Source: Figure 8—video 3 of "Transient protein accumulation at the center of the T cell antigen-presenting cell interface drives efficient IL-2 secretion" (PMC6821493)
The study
The authors image mouse T cells contacting antigen-presenting cells (APCs) and change the localisation of three adaptor proteins, LAT, SLP-76 and Grb2, by fusing them to extra protein domains, to ask how protein distribution at the cell-cell interface relates to T cell function.

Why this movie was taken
It is a representative example for one Grb2 fusion. Primary 5C.C7 TCR transgenic T cells were retrovirally transduced with Grb2 fused to the Vav1 SH3SH2SH3 domains and GFP, then mixed with CH27 B cell lymphoma APCs loaded with 10 µM MCC peptide, with anti-CD80 and anti-CD86 (10 µg/ml each) to block costimulation. Top: differential interference contrast. Bottom: matching top-down maximum projection of the 3D GFP signal (spinning disk confocal), in rainbow-like false colour, increasing from blue to red. The APCs carry no GFP sensor. Images were acquired every 20 s and are played at two per second, so file frames repeat. No clock or scale bar is visible in the frames supplied.

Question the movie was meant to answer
How is Grb2 Vav-GFP distributed in the T cell before, during and after contact with an APC under costimulation blockade?

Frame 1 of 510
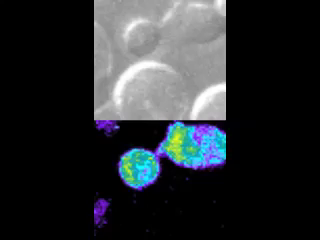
The system is a T cell deciding how to respond to a B cell that presents antigen. The large, GFP-free cells seen only by DIC are probably CH27 lymphoma cells carrying MCC peptide on MHC class II, the ligand of the 5C.C7 receptor. Normally, TCR engagement activates Lck and ZAP-70, which phosphorylate LAT. Grb2 then binds LAT through its SH2 domain and, through its SH3 domains, brings in partners such as SOS, helping to build signalling complexes at the interface. Here Grb2 also carries the Vav1 SH3SH2SH3 module, which adds binding sites and could change where and how long it stays there. CD80/CD86 blockade removes most CD28 input, so the test is what the fusion does with TCR signalling largely alone.

At present the small round T cell looks unpolarised and not yet coupled to the large cell just beneath it, since no flattened interface is evident. Grb2 Vav-GFP fills its cell body unevenly, with a weaker patch that may be the nucleus, and shows no enrichment toward that neighbour. A second GFP-positive body, perhaps two overlapping T cells, is elongated and touches the round cell by a narrow protrusion. Its signal is higher near that end, which in a maximum projection may simply reflect where cytoplasm lies.

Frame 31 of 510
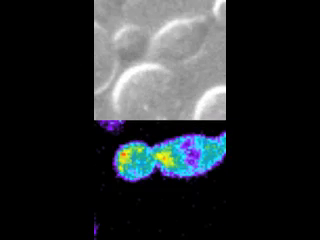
The T cells are still moving and probing, with no clear immunological synapse yet. Over about 40 s (two acquisition steps), the elongated T cell first draws back its narrow protrusion and loses contact with the round one. It then extends again and meets it more broadly, as fast actin-driven crawling could allow. In this cell Grb2 Vav-GFP is highest just behind the advancing end and weakest in a central patch, probably the nucleus. Its neighbour also expresses the GFP fusion and so is another T cell, which makes antigen-driven recruitment there unlikely; cytoplasm gathered at the front is the simpler reading.

The round T cell shifts toward the large, GFP-free cell on its far side. Its Grb2 Vav-GFP, nearly even one step earlier, now peaks on that side. This could be early recruitment to TCR signalling complexes, but no flattened interface is visible and the peak lies within the cell body, so cytoplasmic repositioning fits equally well. The side facing the large cell beneath shows no enrichment.

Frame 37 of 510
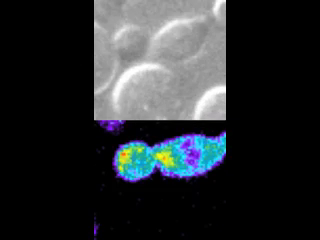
The T cells show no new behaviour here, because this is still the same 20 s acquisition, repeated in the file. The unchanged Grb2 Vav-GFP peaks in both T cells therefore say nothing about whether the protein is stably held there. The next acquisition can begin to separate the two readings for the round T cell. Retention in TCR signalling complexes should keep Grb2 Vav-GFP against a persisting, flattening interface with the large, GFP-free cell, whereas displaced cytoplasm should shift as the cell changes shape.

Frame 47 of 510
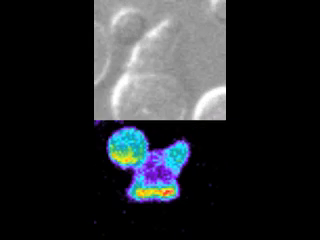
The elongated T cell has now coupled to the large, GFP-free cell beneath, almost certainly a peptide-loaded CH27 APC, and is forming an immunological synapse. Within one 20 s acquisition step it swings its front onto the APC and spreads into a broad, flat interface, seen in DIC as a straight boundary. TCR-driven actin polymerisation and LFA-1 adhesion probably power this spreading.

Grb2 Vav-GFP now forms a thin band spanning most of the interface, instead of a diffuse patch behind the front. That shape favours recruitment, probably through phosphorylated LAT plus Vav1-module contacts, although cytoplasm squeezed between nucleus and interface may contribute. A weak zone, probably the nucleus, separates it from the trailing lobe, which keeps moderate signal. CD80/CD86 blockade has not prevented this early accumulation.

The round T cell stays round, and its Grb2 Vav-GFP peak has moved to another side, so cytoplasmic repositioning is now the better explanation for its earlier peak.

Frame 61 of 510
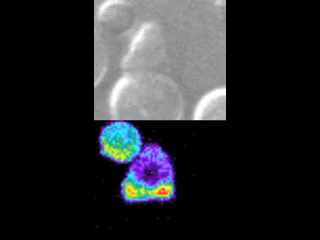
The T cell is consolidating its coupling to the APC. Over one 20 s step it pulls in its trailing lobe and becomes a compact dome, while its flat interface stays about as wide. This probably reflects actomyosin contraction at the rear, with TCR signalling and LFA-1 holding the front. The lobe's disappearance into one smooth outline also favours a single T cell over the two overlapping cells I first considered.

Grb2 Vav-GFP stays concentrated at the interface, but its near-continuous band has become two peaks at the edges with a weaker centre. In side view this could be a peripheral ring tied to edge actin and TCR signalling complexes. However, the peaks fill the corners beside the dim, presumably nuclear region, which now bulges toward the interface, so displaced cytoplasm probably contributes. Persistence at the contact while the cell reshapes still supports some recruitment.

The round T cell moves away from its neighbour without flattening, and its Grb2 Vav-GFP peak weakens.

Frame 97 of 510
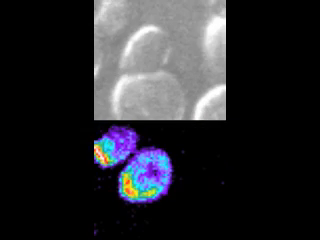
The round T cell has now engaged a target of its own, probably a large, GFP-free cell at the field edge. Over about 40 s (two acquisitions) it first pushes out a short protrusion carrying its Grb2 Vav-GFP peak, then spreads that end into a flat front. There Grb2 Vav-GFP forms a narrow, intense band while signal in the cell body falls, which fits recruitment from cytoplasm to TCR signalling complexes better than mere repositioning. The field edge cuts off part of this contact, so the partner is not fully visible.

The first T cell keeps its broad interface with the APC but rounds up. Its two edge peaks merge into one off-centre peak, which weakens my peripheral-ring idea. The accumulation then splits again, and its stronger part bends up one free flank, leaving weaker signal along the rest of the interface. Adhesion thus outlasts tight Grb2 Vav-GFP focusing, perhaps because signalling complexes turn over or cytoplasm shifts around the nucleus.

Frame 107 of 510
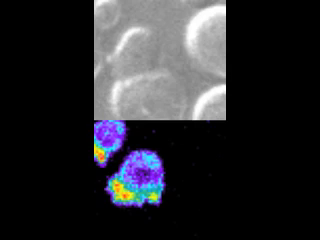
The first T cell is remodelling its contact while staying coupled to the APC. Within about one 20 s step it pushes a ruffled lobe out of the flank beside the interface, so a rounded cell becomes a dome on a broader foot, probably through renewed actin polymerisation at the synapse edge. Grb2 Vav-GFP's strongest accumulation fills this lobe and the adjoining corner, with a weaker peak at the opposite edge. I read the earlier flank signal as loss of focusing, but it may instead have preceded this extension.

Moderate Grb2 Vav-GFP now spans the whole base as a thick layer, with the presumed nucleus set behind it. This depth suggests an actin-rich cytoplasmic zone as well as membrane-bound signalling complexes. A small notch in the base suggests an uneven interface.

The round T cell pulls its body away from this neighbour, but Grb2 Vav-GFP stays concentrated in a tapering foot. Its peak looks weaker, although the field edge cuts the contact, so loss of recruitment is uncertain.

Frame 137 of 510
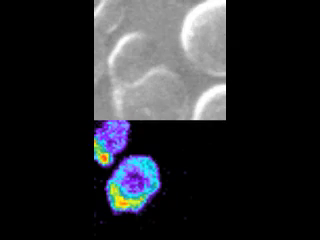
The first T cell is shifting its contact to one side of the APC. Over about 40 s (two acquisitions) its lobe first pushes down over the APC's shoulder, then the cell tightens around it. The interface bends from nearly flat to S-shaped as the T cell sinks in on one side and the APC bulges up on the other, so the earlier notch was probably the start of this bend. Actin-driven protrusion on a deformable APC would explain it.

Grb2 Vav-GFP follows the lobe, first along its free flank and tip, then as a crescent spreading back along the contact, while the opposite edge peak fades. Signal on the free flank argues that not all of it sits in synaptic TCR complexes. The hottest spots weaken slightly as cytoplasm around the presumed nucleus brightens, which could mean partial release or simply cytoplasmic redistribution.

The round T cell's foot retains a compact, intense peak, so I no longer suspect loss of accumulation there. In the first of these steps the margin of the large, GFP-free cell at the field edge is still visible just below the foot, so continued contact with that cell is plausible. In the second the margin can no longer be made out.

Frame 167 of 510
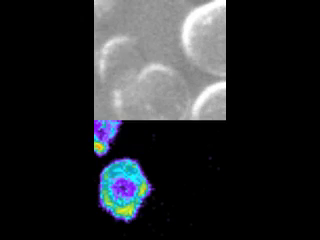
The first T cell keeps sliding onto the APC's flank while remaining coupled. Over about 40 s (two acquisitions) its body shifts around the shoulder, the APC's exposed top rounds up, and the lower boundary blurs in DIC, probably because the two cells now overlap obliquely. Continued actin-driven protrusion with adhesion at the synapse would explain this.

Grb2 Vav-GFP loses its strong crescent in the first step, leaving a weaker peak at the leading tip. In the second, a new peak appears at the opposite corner, over the APC's shoulder. The two peaks sit near the contact's ends with weaker signal between, which partly revives the peripheral-ring idea I had weakened. Yet signal also rises along the free flank around the compact, presumably nuclear, dim zone, so partial release into cytoplasm is equally plausible.

The round T cell's foot keeps its accumulation, somewhat weaker, as the cell moves out of the field.

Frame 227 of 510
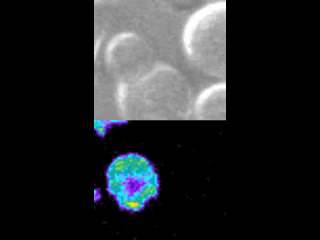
The first T cell stays coupled to the APC but is losing its preferential accumulation of Grb2 Vav-GFP at the contact. Over about 80 s (four acquisitions), the interface sharpens in DIC and straightens into an oblique boundary, while the APC's top is drawn into a blunt peak. The T cell body rounds up and shifts back toward the APC's shoulder, so the slide along the flank has stalled, probably as cortical tension rebalances against adhesion.

The shoulder peak flares briefly halfway through and then fades, leaving a small peak in the lobe tip on the APC's flank. Such short-lived end peaks weaken the peripheral-ring idea again. Meanwhile Grb2 Vav-GFP rises in the cap to about the level at the contact as the dim, presumably nuclear, zone moves toward the contact. In other work on this T cell and APC pair, deep accumulation in an actin-rich lamellum behind the interface is largely limited to the first three minutes of coupling (PMC4523204). The loss here, complete three to four minutes after coupling, could therefore reflect dissolution of such a zone with release of its complexes, though cytoplasm displaced by the nucleus probably contributes.

The round T cell keeps its foot peak until it has largely left the field, and a second GFP-positive body comes in beside it, so its later recruitment cannot be judged.

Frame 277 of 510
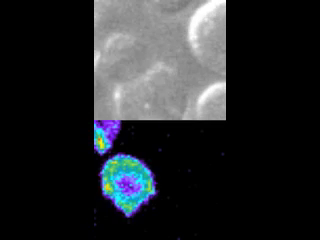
The first T cell is still coupled to the APC but no longer holds Grb2 Vav-GFP preferentially at the contact. Over about 60 s (three acquisitions), it pulls in the lobe on the APC's flank and the lobe's bright tip disperses. It then becomes angular, with a small corner near the APC's shoulder, and finally extends a pointed process down the flank again. This suggests repeated actin-driven probing at the edge of a lasting adhesion. Grb2 Vav-GFP now forms a shell around the dim, presumably nuclear, centre, with its strongest patch on the free flank, which fits declining synaptic recruitment better than a stable complex. A weakly GFP-positive neighbour brushes that flank and leaves, yet the patch remains, so it does not need that contact.

What is probably the round T cell re-enters with its foot peak brighter and its body dim. My note that its later recruitment could not be judged was therefore premature: concentration persists, though no target is visible at the tip.

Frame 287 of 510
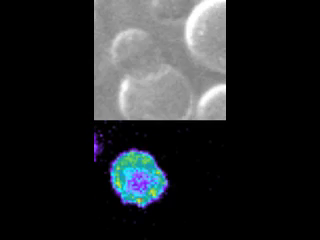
The first T cell remains coupled to the APC and rebuilds its contact side within about one 20 s step. It draws in the pointed process on the APC's flank and widens into a blunt, irregular base, while DIC shows the interface curving where the T cell presses into the APC's top. The couple shifts together, so adhesion is holding as the edge protrusion collapses, probably through local actin disassembly or contraction.

Grb2 Vav-GFP now shows small foci along this base, one in the contact centre and another toward the APC's shoulder. My reading of declining synaptic recruitment may therefore be too simple, as signalling complexes could be re-forming in patches. But the foci are few and only one step old, the cap away from the APC keeps broad signal, and the free-flank patch persists though weaker. Cytoplasm displaced from the retracted process could also explain them.

The probable round T cell has almost left the field again, taking its foot peak out of view.

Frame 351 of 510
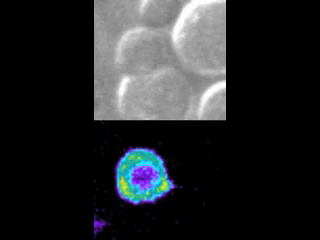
The first T cell remains coupled to the APC while repeatedly reshaping its contact, without rebuilding a lasting Grb2 Vav-GFP accumulation. Over about 80 s (four acquisitions), its base bulges over the APC, pulls tight into a straight oblique interface with pointed corners, then rounds up as a short process emerges near the APC's shoulder. Alternating edge protrusion and cortical contraction around a stable adhesion would explain this.

The basal foci disperse within one step, so my suggestion of re-forming signalling patches now looks weak. Grb2 Vav-GFP later brightens as a short band beside the shoulder, then occupies both lower corners, with weaker signal across the contact centre. Brief recruitment is possible, but substantial signal in the cap and around the compact, presumably nuclear, dim zone fits largely cytoplasmic protein.

A second large, GFP-free cell closes in on the T cell, and the new process points into the gap between it and the APC. A small, round, GFP-free cell, probably an untransduced T cell, also comes up against the cap, which gains no matching enrichment. Whether the process is antigen-driven probing or squeezing by these neighbours is unclear.

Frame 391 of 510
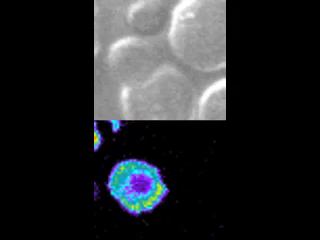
The first T cell stays coupled to the APC and, by the end of the interval, regains a modest Grb2 Vav-GFP bias toward the contact. Over about 60 s (three acquisitions), it first extends a second small process toward the large GFP-free neighbour, leaving a concave flank between two projections. It then withdraws this process and tightens against the APC along an oblique interface. Local actin-driven probing, then cortical contraction, would explain this, although pressure from the neighbour may also shape the flank. Without a flattened interface there, a second synapse is not evident.

Grb2 Vav-GFP loses its free-flank patch, then gathers from a small corner focus into a curved band along much of the APC contact. The band lies in the strip between the presumed nucleus and the APC, so renewed recruitment is plausible. It is weaker than the early band, seen in only one acquisition, and accompanied by substantial cytoplasmic signal, so crowding by the nucleus remains possible.

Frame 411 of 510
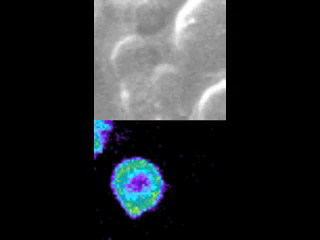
The first T cell stays coupled to the APC but again loses its Grb2 Vav-GFP bias toward the contact, within about one 20 s step. The curved band breaks up, leaving one small focus in a blunt process down the APC's flank and a weaker patch toward the shoulder. Signal in the cap is now comparable, and the presumed nucleus sits nearer the cell centre. My suggestion of renewed recruitment therefore looks weak: crowding by the nucleus, or at most brief binding to signalling complexes, fits better.

The T cell also draws in its shoulder corner as the flank process forms, so edge activity switches ends of the contact, probably through local actin assembly and contraction. The large neighbour has backed off slightly, opening the gap beside that corner, so mounting pressure from it is unlikely to explain the retraction. The small, round, GFP-free cell still lies close to the cap, which shows no matching enrichment.

More GFP-positive cell enters at the field edge without the earlier intense peak, though whether it is the round T cell is uncertain.

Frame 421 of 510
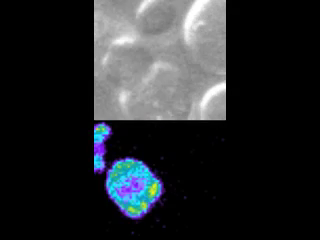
The first T cell tightens against the APC again and regains Grb2 Vav-GFP along the contact within one 20 s step. It pushes a corner out at the APC's shoulder while the blunt flank process broadens, so its rounded underside becomes a straighter oblique front, and DIC shows a sharper boundary there. Local actin assembly at the shoulder, with adhesion and cortical tension flattening the front, would explain this.

Grb2 Vav-GFP forms a strong patch just inside the shoulder corner and smaller foci toward the flank, while most of the cap and free flank dim slightly. The presumed nucleus has not moved closer to the contact, so my preference for nuclear crowding now looks too strong. Brief, patchy recruitment to signalling complexes regains weight, although cytoplasm filling the new corner could also contribute, and this is one acquisition.

The GFP-positive cell at the field edge now shows two lobes joined by a dim zone, one close to the T cell's free flank, which shows no enrichment.

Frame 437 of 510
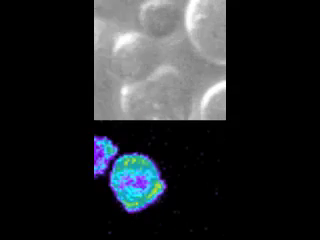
The first T cell keeps its grip on the APC and hooks a small lip over the APC's shoulder within about one 20 s step, while its front stays a straight oblique edge. DIC shows the APC's top rounder and the boundary less steep, so both cells are deforming. Actin assembly at the shoulder corner, with adhesion holding the rest, would explain this.

Grb2 Vav-GFP's shoulder patch lasts into a second acquisition, thinning into a strip along the contact that runs into the lip. This persistence and shape modestly favour local recruitment to signalling complexes over chance cytoplasmic filling. It remains partial: the middle focus is gone as a separate spot, the patch near the APC's flank weakens, and cap signal rises, so much of the protein is still cytoplasmic.

The GFP-positive neighbour's two lobes give way to one broad body with a blunt tip close to the T cell, which shows no enrichment on the facing flank.

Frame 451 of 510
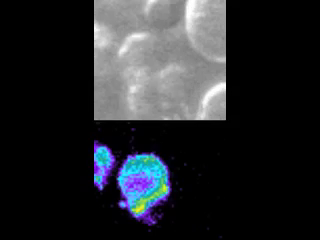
The first T cell restores a continuous accumulation of Grb2 Vav-GFP along its APC contact, the clearest since the early band, within about one 20 s step. The shoulder strip and flank patch join into a band spanning the oblique front, brightest in the flank process, while the cap dims. Shoulder enrichment has now lasted three acquisitions, and the presumed nucleus lies toward the free flank rather than against the whole band. Renewed recruitment to signalling complexes therefore fits better than crowding, although cytoplasm filling the narrowed flank process may explain the hottest spot. CD80/CD86 blockade thus still permits late, intermittent enrichment.

The T cell also absorbs its shoulder lip into a smooth corner. Weak, ragged GFP signal beyond the contact is probably a thin lamella over the APC, and a small round body beside the process could be a bleb or shed fragment. The couple shifts together, so adhesion holds, but blurred DIC hides the boundary. The GFP-positive neighbour draws back its blunt tip.

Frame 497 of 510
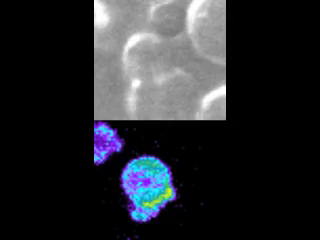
The first T cell holds a continuous Grb2 Vav-GFP band along its APC contact while the edge beside it keeps moving. Over about 60 s (three acquisitions), it blunts the process on the APC's flank and pulls in the ragged lamella. It then extends a tapering process down the flank and finally rounds this into a lobe, consistent with cycles of actin assembly and contraction around a lasting adhesion.

The Grb2 Vav-GFP band survives these changes, although its brightest part moves from the flank to the middle of the contact and then to the shoulder. Over the first two steps the average at the contact holds while the cap dims further, as expected if protein shifts from cytoplasm to the contact. The new process has only a small tip focus, and the final lobe is dimmer than the band. Cytoplasmic filling is therefore a weaker explanation for the band than I allowed, and recruitment to signalling complexes, perhaps turning over along the contact, fits better. The unbroken band has now lasted four acquisitions, after two in which enrichment was mainly a shoulder patch, so this late phase is more sustained than my "intermittent" implied, even under costimulation blockade. Cap signal still shows a substantial cytoplasmic pool.

The GFP-positive neighbour moves away, and the facing flank shows no matching enrichment.

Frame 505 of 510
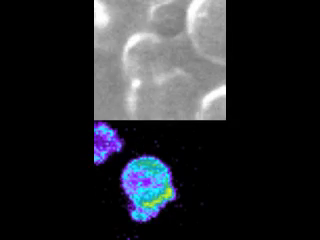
The T cell shows no new behaviour here, because this is still the same 20 s acquisition, repeated in the file. The unchanged Grb2 Vav-GFP band along the APC contact therefore adds nothing to the four acquisitions of continuous band already counted, and cannot show whether the protein is stably bound or exchanging.

With only a few file frames left, the T cell is still coupled to the APC. Its Grb2 Vav-GFP is concentrated along the contact toward the shoulder, the flank lobe is dimmer, and a substantial pool remains in the cap. Across the movie, this cell accumulated the fusion early, largely lost that focus while staying attached, and regained a weaker one late. Adhesion and Grb2 Vav-GFP enrichment are thus separable under costimulation blockade. Whether the Vav1 module drives the late return cannot be judged from this movie alone, without unmodified Grb2 for comparison.

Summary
When peptide-MHC engages a T cell's TCR, phosphorylated LAT normally recruits Grb2 and its partners, while actin and LFA-1 normally build and hold the synapse. Times assume 20 s per acquisition (15 file frames); contact-to-cap ratios are estimated from the false-colour scale. At 0 s, Grb2 Vav-GFP was unevenly cytoplasmic in unpolarised or crawling T cells. By about 60 s, the elongated T cell had flattened onto a large, GFP-free cell, almost certainly an APC, and formed a band of Grb2 Vav-GFP at the contact. Until about 180 s, signal at the contact was roughly twice that in the cap (1.7 to 2.6), while the accumulation split, concentrated in corners and followed an edge lobe down the APC's flank. The ratio fell to about 1.2 by 220 s and stayed near 1 from 240 to 500 s, although the pair remained attached, with the protein largely cytoplasmic around a presumed nucleus apart from brief foci. A short-lived band at 520 s and a shoulder patch at 560 to 580 s preceded a weaker but continuous band (1.2 to 1.4) from 600 s to the last acquisition at 660 s. Meanwhile the T cell repeatedly extended and withdrew edge processes, probably through cycles of actin assembly and contraction.

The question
The movie answers partly. Before contact, Grb2 Vav-GFP is cytoplasmic and uneven (frames 1 and 31). Soon after coupling, it concentrates strongly at the interface (47 and 61), then becomes patchy and extends onto a free flank (97 to 167). During prolonged contact it largely loses this preference (227 to 411), regains patches (421 and 437), then forms a weaker band (451 to 505). Costimulation blockade therefore permits both early and late enrichment in this cell. Detachment is never seen, so the distribution after contact ends remains unknown. A maximum projection cannot separate membrane recruitment from nearby cytoplasm. In the companion movies, a Grb2-GFP cell under full stimulus keeps its contact bias for about six minutes after coupling, while an SLP-76 Vav-GFP cell under blockade largely loses its bias within about three. These are single cells, and the first differs in both fusion and stimulus, so they cannot show what the fusion or the blockade changes.

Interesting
1. The T cell stays attached while contact enrichment falls and returns. The early loss fits the actin-rich lamellum known from this T cell and APC pair, where deep accumulation is largely limited to the first three minutes (PMC4523204); the late band would then need a second episode of assembly or signalling. I am confident of the sequence, not of its cause. Image calcium, F-actin and a phosphotyrosine reporter alongside many couples, comparing unmodified Grb2 and an SH2-dead fusion.

2. A deep layer of Grb2 Vav-GFP forms early despite blockade (frame 107). In the same system, blockade cut lamellal SLP-76 from 58% to 13% of couples at 40 s (PMC4523178), so the Vav1 module might partly restore this location. However, unmodified Grb2 itself joins the lamellum only partly and keeps central enrichment for minutes in unblocked cells (PMC4523204). Confidence is low from one cell. Classify patterns in many couples, with and without blockade, and mutate the Vav1 SH3 domains.

3. Strong Grb2 Vav-GFP extends onto the free flank and precedes a lobe pushed out there (97 to 107). The Vav1 module might link it to edge actin, although cytoplasmic filling is equally possible. Confidence is low to moderate. Co-image F-actin, a cytoplasmic volume marker and the membrane in 3D, then acutely inhibit Arp2/3.

